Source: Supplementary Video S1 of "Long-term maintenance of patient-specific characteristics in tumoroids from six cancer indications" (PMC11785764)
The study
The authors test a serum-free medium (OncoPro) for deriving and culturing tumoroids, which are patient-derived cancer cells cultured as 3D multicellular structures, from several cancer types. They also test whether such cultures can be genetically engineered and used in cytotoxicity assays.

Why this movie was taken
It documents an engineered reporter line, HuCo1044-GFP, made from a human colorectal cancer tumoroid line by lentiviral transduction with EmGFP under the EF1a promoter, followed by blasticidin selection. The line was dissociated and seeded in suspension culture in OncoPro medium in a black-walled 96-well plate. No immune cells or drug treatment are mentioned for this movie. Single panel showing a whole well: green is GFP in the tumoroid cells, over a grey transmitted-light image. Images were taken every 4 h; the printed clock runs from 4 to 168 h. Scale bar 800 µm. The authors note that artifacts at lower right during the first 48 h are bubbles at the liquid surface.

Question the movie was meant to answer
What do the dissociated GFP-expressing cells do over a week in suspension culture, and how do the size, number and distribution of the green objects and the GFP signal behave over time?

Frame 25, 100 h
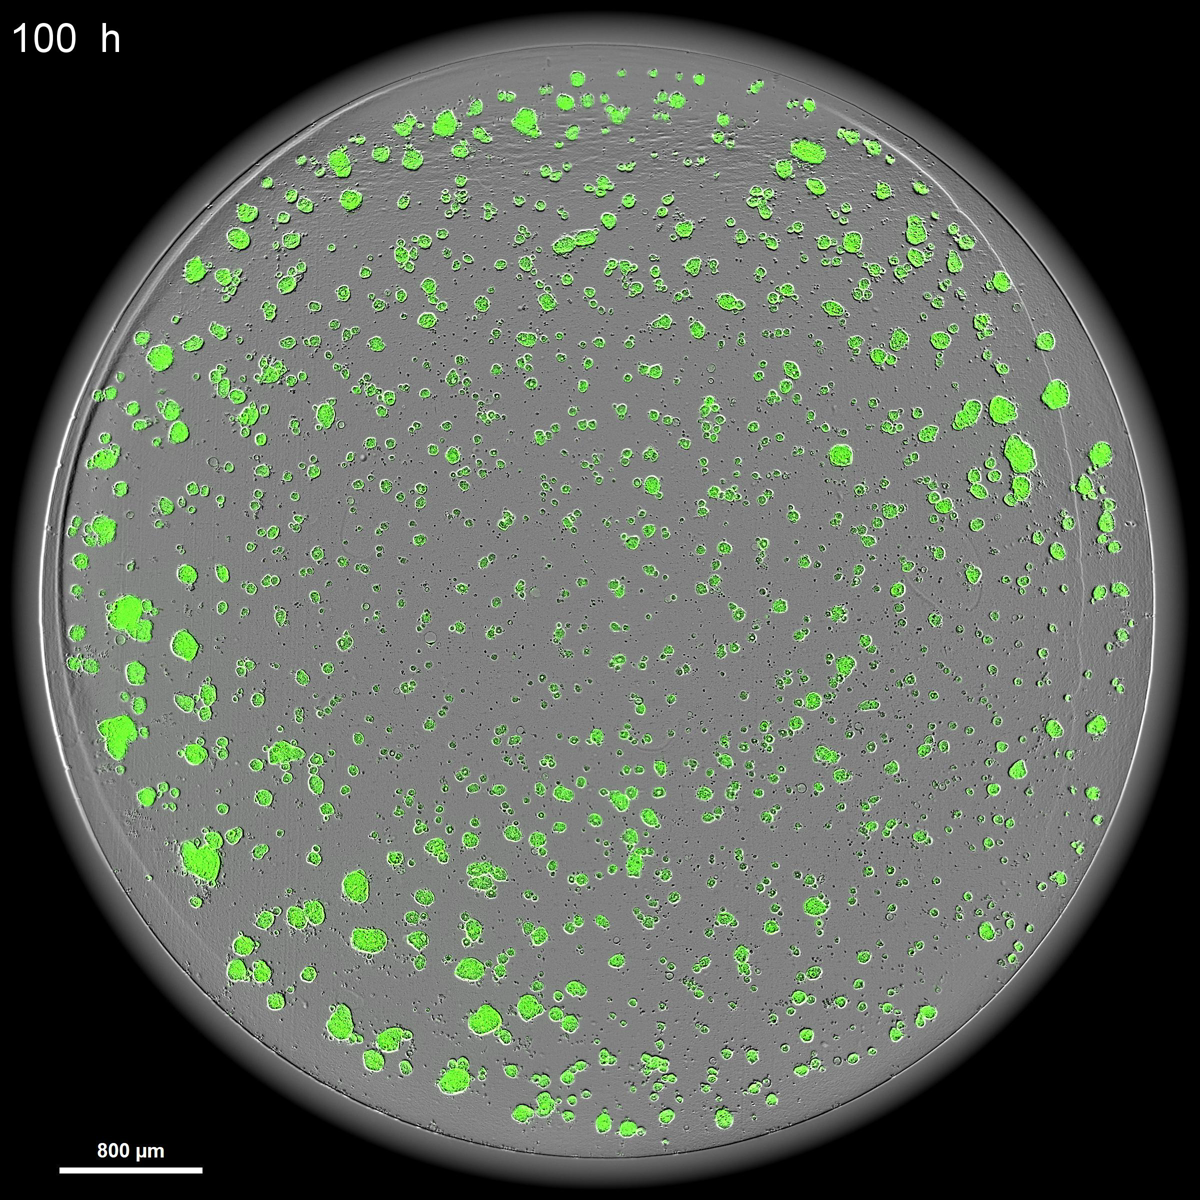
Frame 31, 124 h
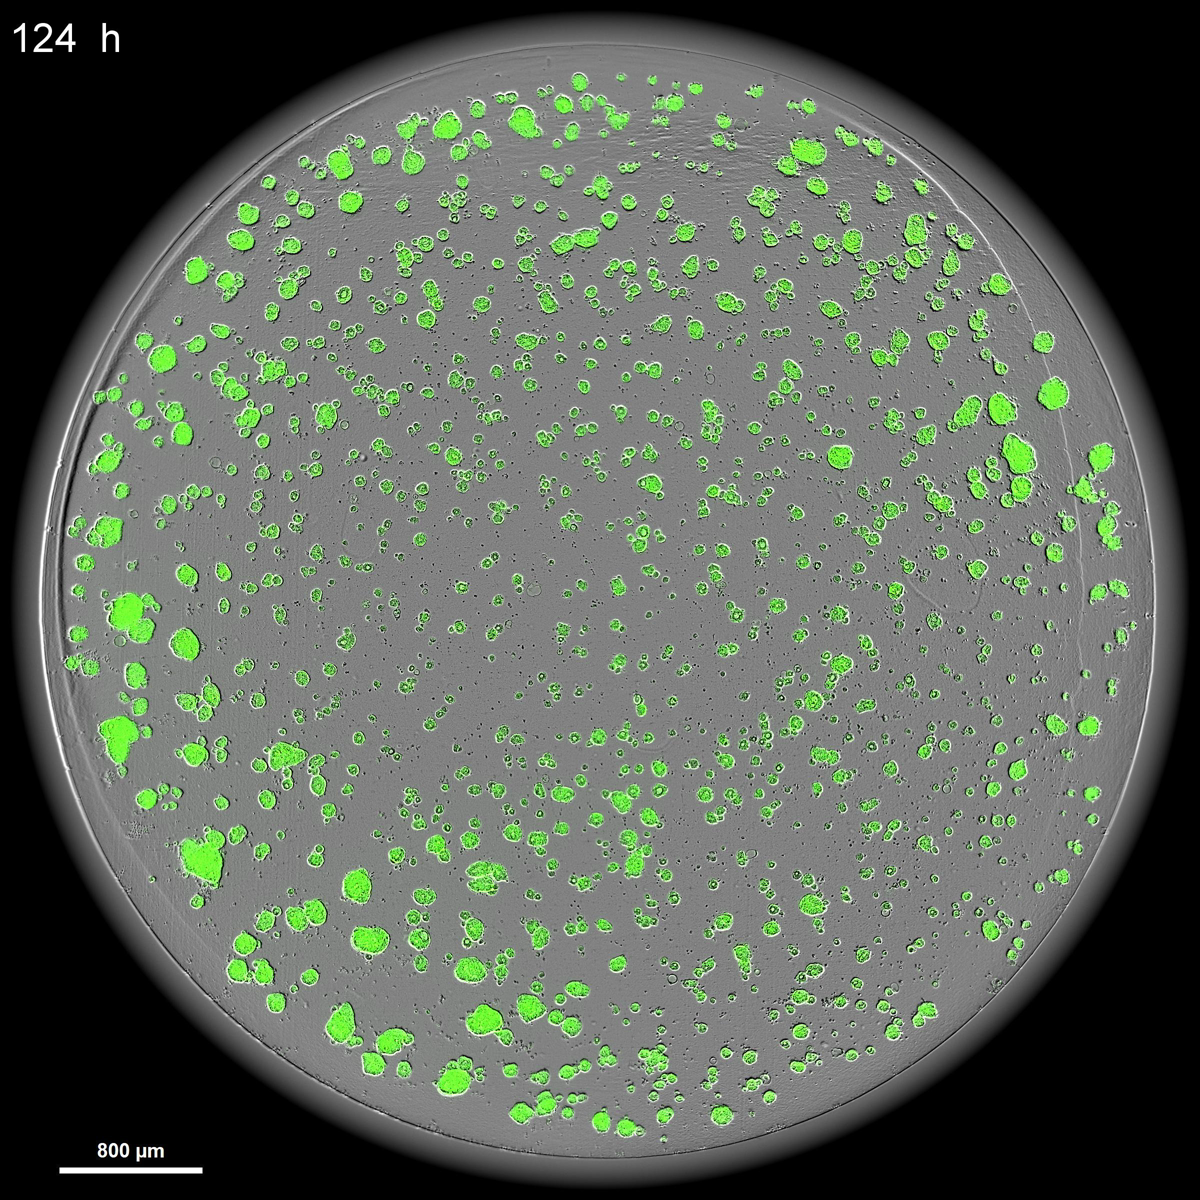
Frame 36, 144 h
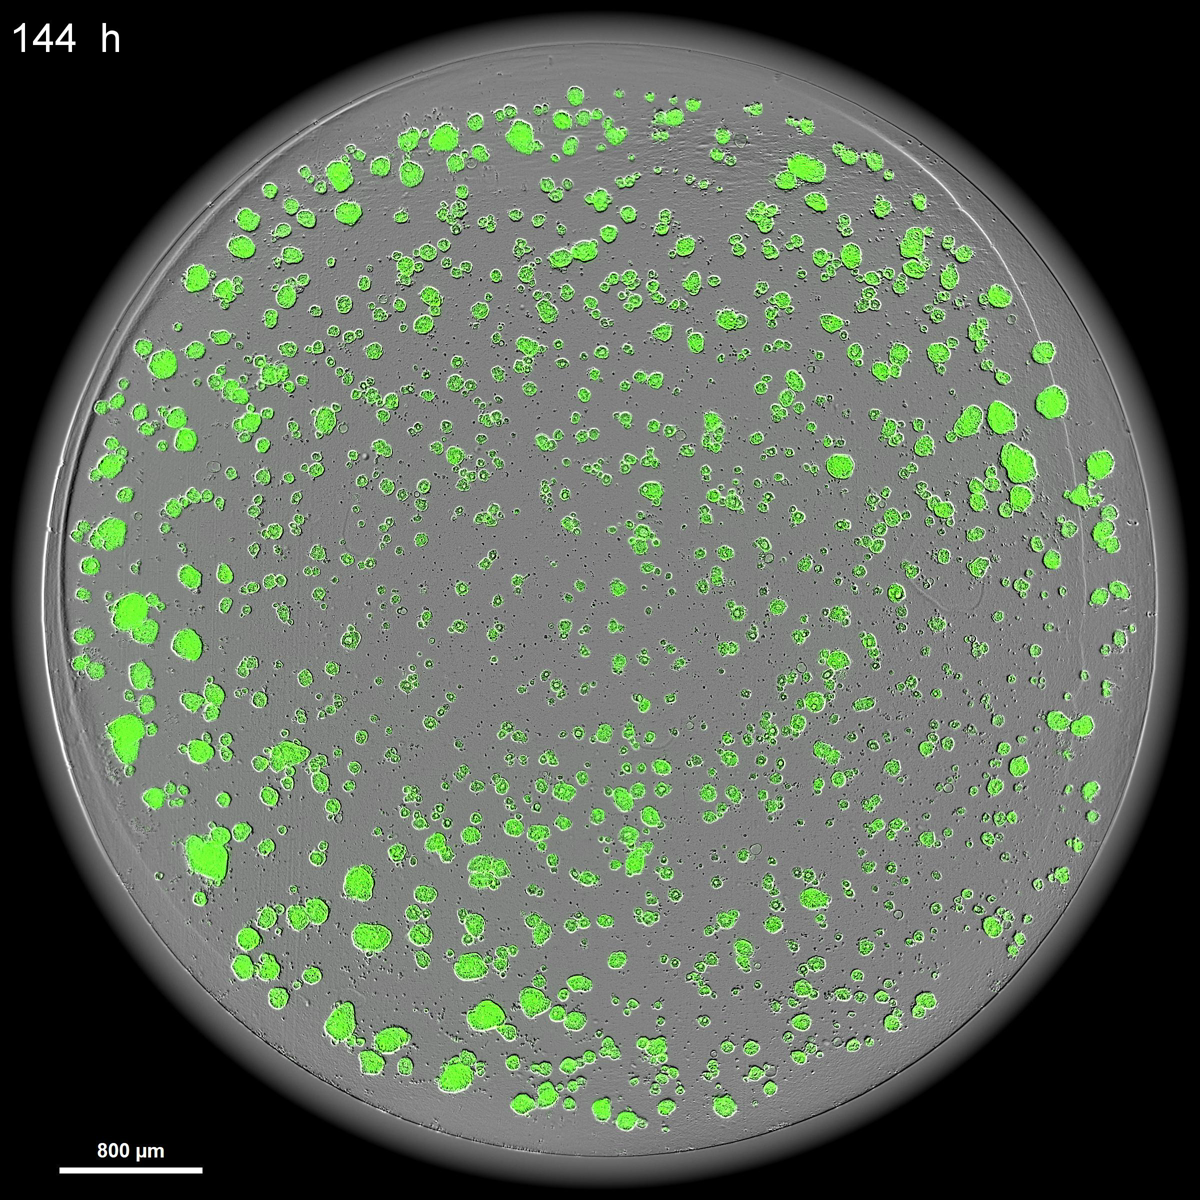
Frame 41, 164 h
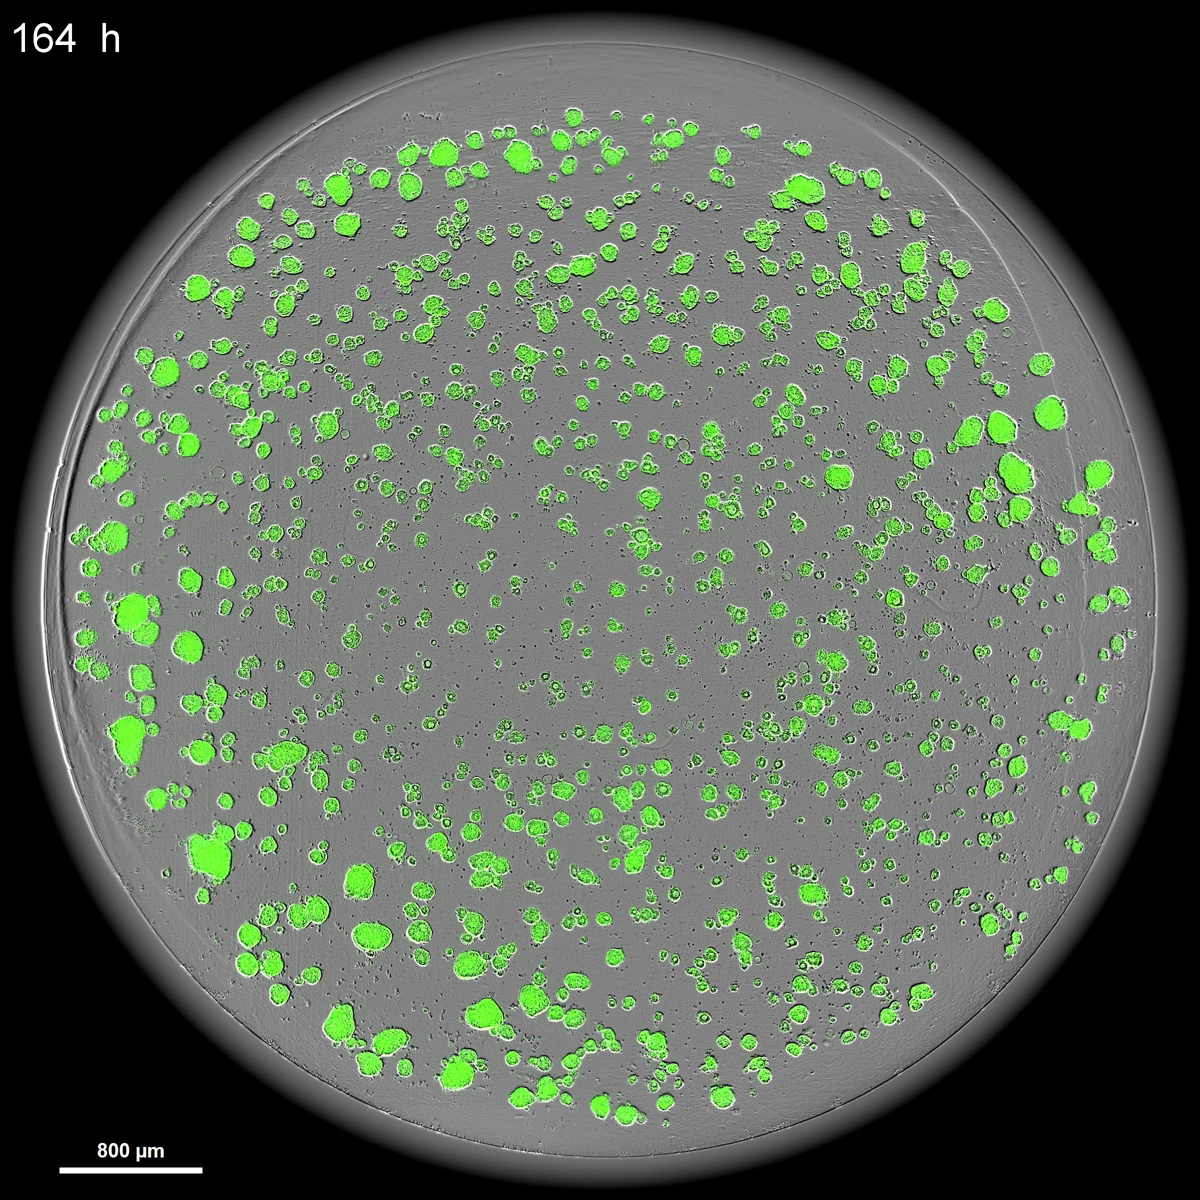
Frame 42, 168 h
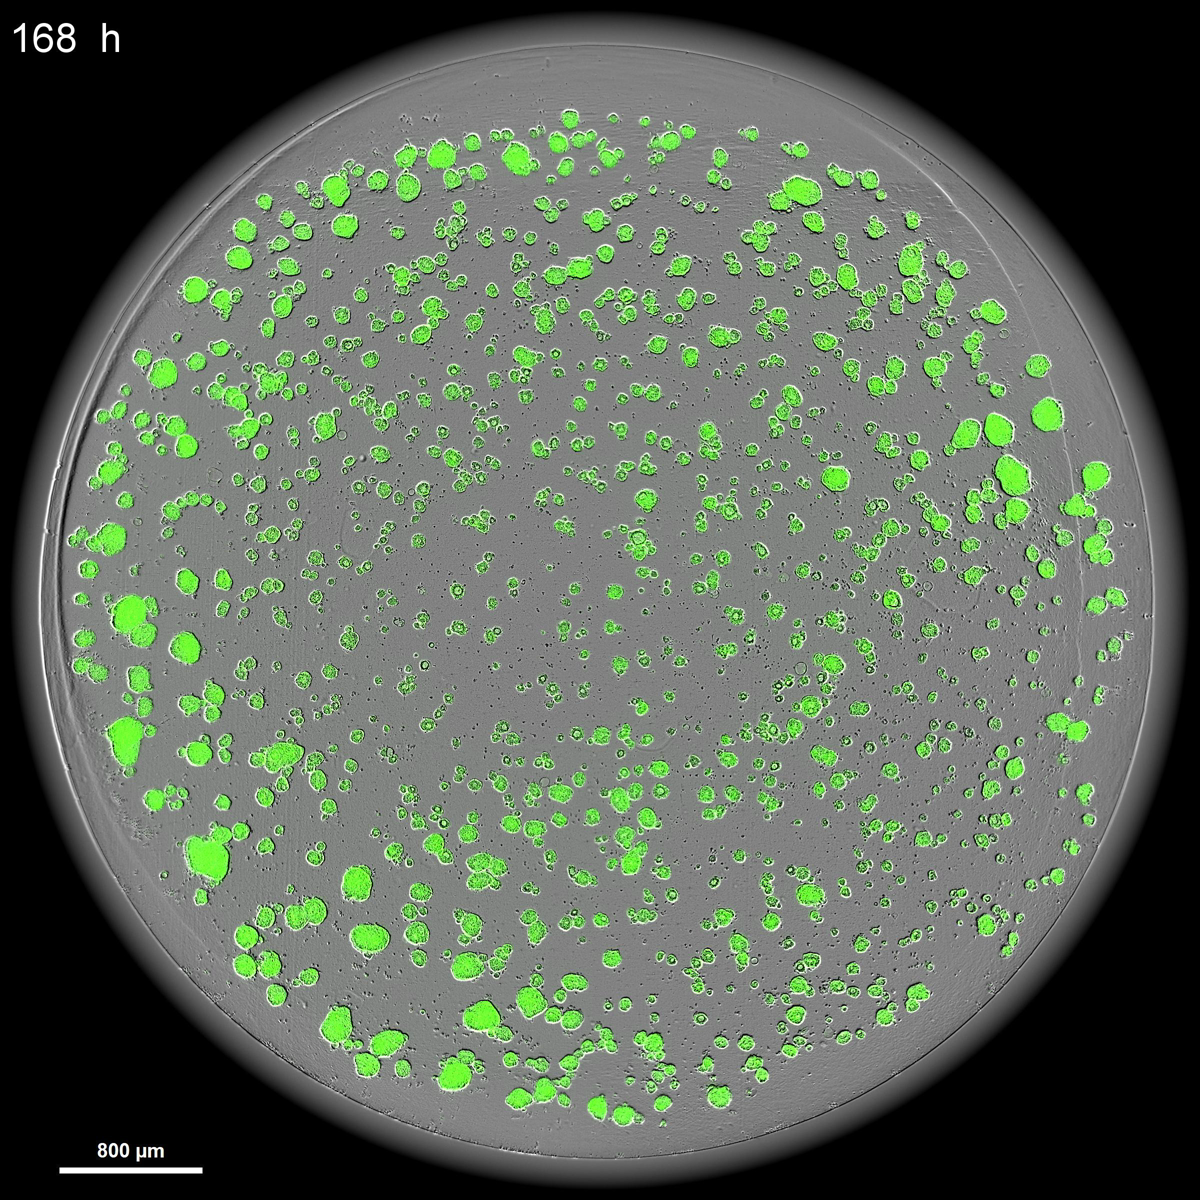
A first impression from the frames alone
Tumoroids jump inward together in three discrete steps, with stillness between. The frames show rim tumoroids shifting inward within single 4 h intervals (88-92, 140-144 and 160-164 h), by about 45, 75 and 80 µm at the upper rim. Large and small bodies move together and keep their neighbour arrangement, while marks on the plastic stay put. Independent migration would scramble neighbours and act continuously, and simple sloshing should scatter loose bodies. Inference: the tumoroids are linked by an unseen layer (secreted mucin or matrix, added matrix, or a medium-derived film) that stores tension and slips. The alternative is a handling event acting on such a layer. The background mentions no layer of this kind in this suspension culture.

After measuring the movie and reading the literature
Handling jolts shift "floating" tumoroids like one sheet
In one well, tumour clusters described as floating freely shifted together in three sudden steps and kept their arrangement, probably because the basement-membrane gel added to the medium links them into a sheet that shortens when the plate is disturbed.

First, what could not be tested: there is no matrix stain, no bead or gel-free control, no second well and no handling log. The motion is shown; its cause is inferred, from one well and three steps.

Dissociated colorectal tumour cells gathered into clusters and then grew almost in place. Against that stillness the upper rim moved about 50, 79 and 96 µm at 88-92, 140-144 and 160-164 h, while no quiet interval exceeded 4.5 µm. Wall and plastic marks did not take part.

One correction: this is not an even inward pull. The population shortens mostly along one image axis, top moving most, bottom moving back less, left and right hardly at all. The map is nearly the same each time (correlation 0.91-0.97).

The tumoroids behave as parts of one sheet: 543 of 546 object-events followed the shared motion and none stayed. Neighbouring blocks agreed to about 3 µm, with no size trend. Small cell-free specks gave a mixed answer. Well away from green, 57 moved and 3 stayed. A wider test among the tumoroids gave 101 moved, 32 stayed and 369 unclear; at the outer edge 9 moved and 64 stayed. Some debris is visibly left behind. This fits a layer sliding over plastic and leaving stuck debris, but does not prove a continuous layer.

An ordinary material is at hand: the suspension protocol adds 2% Geltrex and exchanges medium every 2-3 days, which the background given to the first reader left out. An ordinary trigger is likely too. At all three steps the well jumped in the field of view and went back at the next scan; these are the three strongest such events of 40 (chance 1 in 9,880, score chosen afterwards; simpler test p=0.003). Two weaker jumps had no step, so not every disturbance suffices. The reader's linking layer is therefore supported, and its own alternative, a handling event acting on such a layer, is the better version. Self-timed slipping is not.

Who supplies the force is open. Creep rose from 0.8 to 2.9 µm per 4 h and step size rose as well, as growing clusters loading a layer might do, but flow or tilt could compact it equally well.

The paper's passages and figures opened do not mention the shifts. The nearest paper opened reports matrix shifts after medium changes in solid collagen (PMC12859480). What is left as new is modest: sheet-like coupling in a dilute-gel "suspension" well. It matters mainly for tracking and for treating tumoroids in one well as independent.

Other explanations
1. Spontaneous stick-slip without outside trigger. For: slow creep between steps; two disturbances without a step. Against: all 3 steps coincide with wall go-and-return events. 8%.

2. Loose, unlinked bodies swept by sloshing or pipette flow. For: coincides with handling; some specks stay, which could be stuck debris while loose bodies move. Against: 0 of 546 green object-events stay, residual about 3 µm, no size trend, almost no rotation, top and bottom both move toward the middle, same map three times. 8%.

3. Passive compaction of the layer by flow or tilt, no cell tension: a variant of the best explanation. For: one-axis direction repeated, as with repeated handling. Against: nothing decisive; step size grows over only three events. 55%, not excluded.

4. Layer made of secreted mucin or matrix instead of Geltrex. Untested. 15%.

5. Peeling plate coating carrying the tumoroids. Against: wrinkled texture and 64 edge specks stay with the plastic. 3%.

6. Imaging artefact (drift, magnification, focus, splice). Against: wall radius and plastic marks unchanged, displacement permanent. Under 1%.

7. Active migration. Against: lockstep over 50-100 µm within one interval, then stillness. Under 1%.

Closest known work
Nearest: PMC12859480 (TRACE-QC; opened, passages by keyword). Same: spheroids shift between time points after medium changes, mechanical disruption or matrix detachment; corrected with an affine transform. Differs: solid collagen matrix, imaged at 0, 24, 48, 72 and 168 h. Left as new here: shifts shared by a whole "suspension" well with dilute BME, mapped at 4 h steps as a repeated one-axis shortening.

PMC8438070 (dilute-matrix colorectal tumoroids; opened, passages by keyword). Same: dilute BME; at 3% Matrigel tumoroids settle and adhere to the bottom and need pipetting every 2-3 days. Differs: says 3-5% Matrigel does not solidify at 37 C; no sheet-like coupling in the passages read.

PMC11659324 (breast organoids, 5% Matrigel suspension; opened, passages by keyword). Same format; no collective motion in the passages read.

PMC6514079 (chick intestinal organoids; search entry only, not opened). Differs: about 1 in 10 migrates through the gel at 10-20 µm/h.

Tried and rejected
- My first speck test (57 move, 3 stay) was too favourable: it excluded the outer rim and specks near green. The wider test found many fixed specks, so the claim that all debris moves is withdrawn.
- Drift or stage jump alone: rejected after subtracting wall motion.
- Wrinkled texture as the moving film: rejected, it follows the plastic.
- Even radial contraction: suggested by the radial average, rejected by the map.
- Size-dependent flow transport: no trend.
- Brightness or sharpness change at the steps: none, but the display looks background-normalised, so uninformative.
- The first single-object tracker had a long mismatch tail even in quiet intervals (95% local deviation about 150 µm); replaced by block matching and the test in a check.
- Runs in checks failed or stopped early and were repeated.

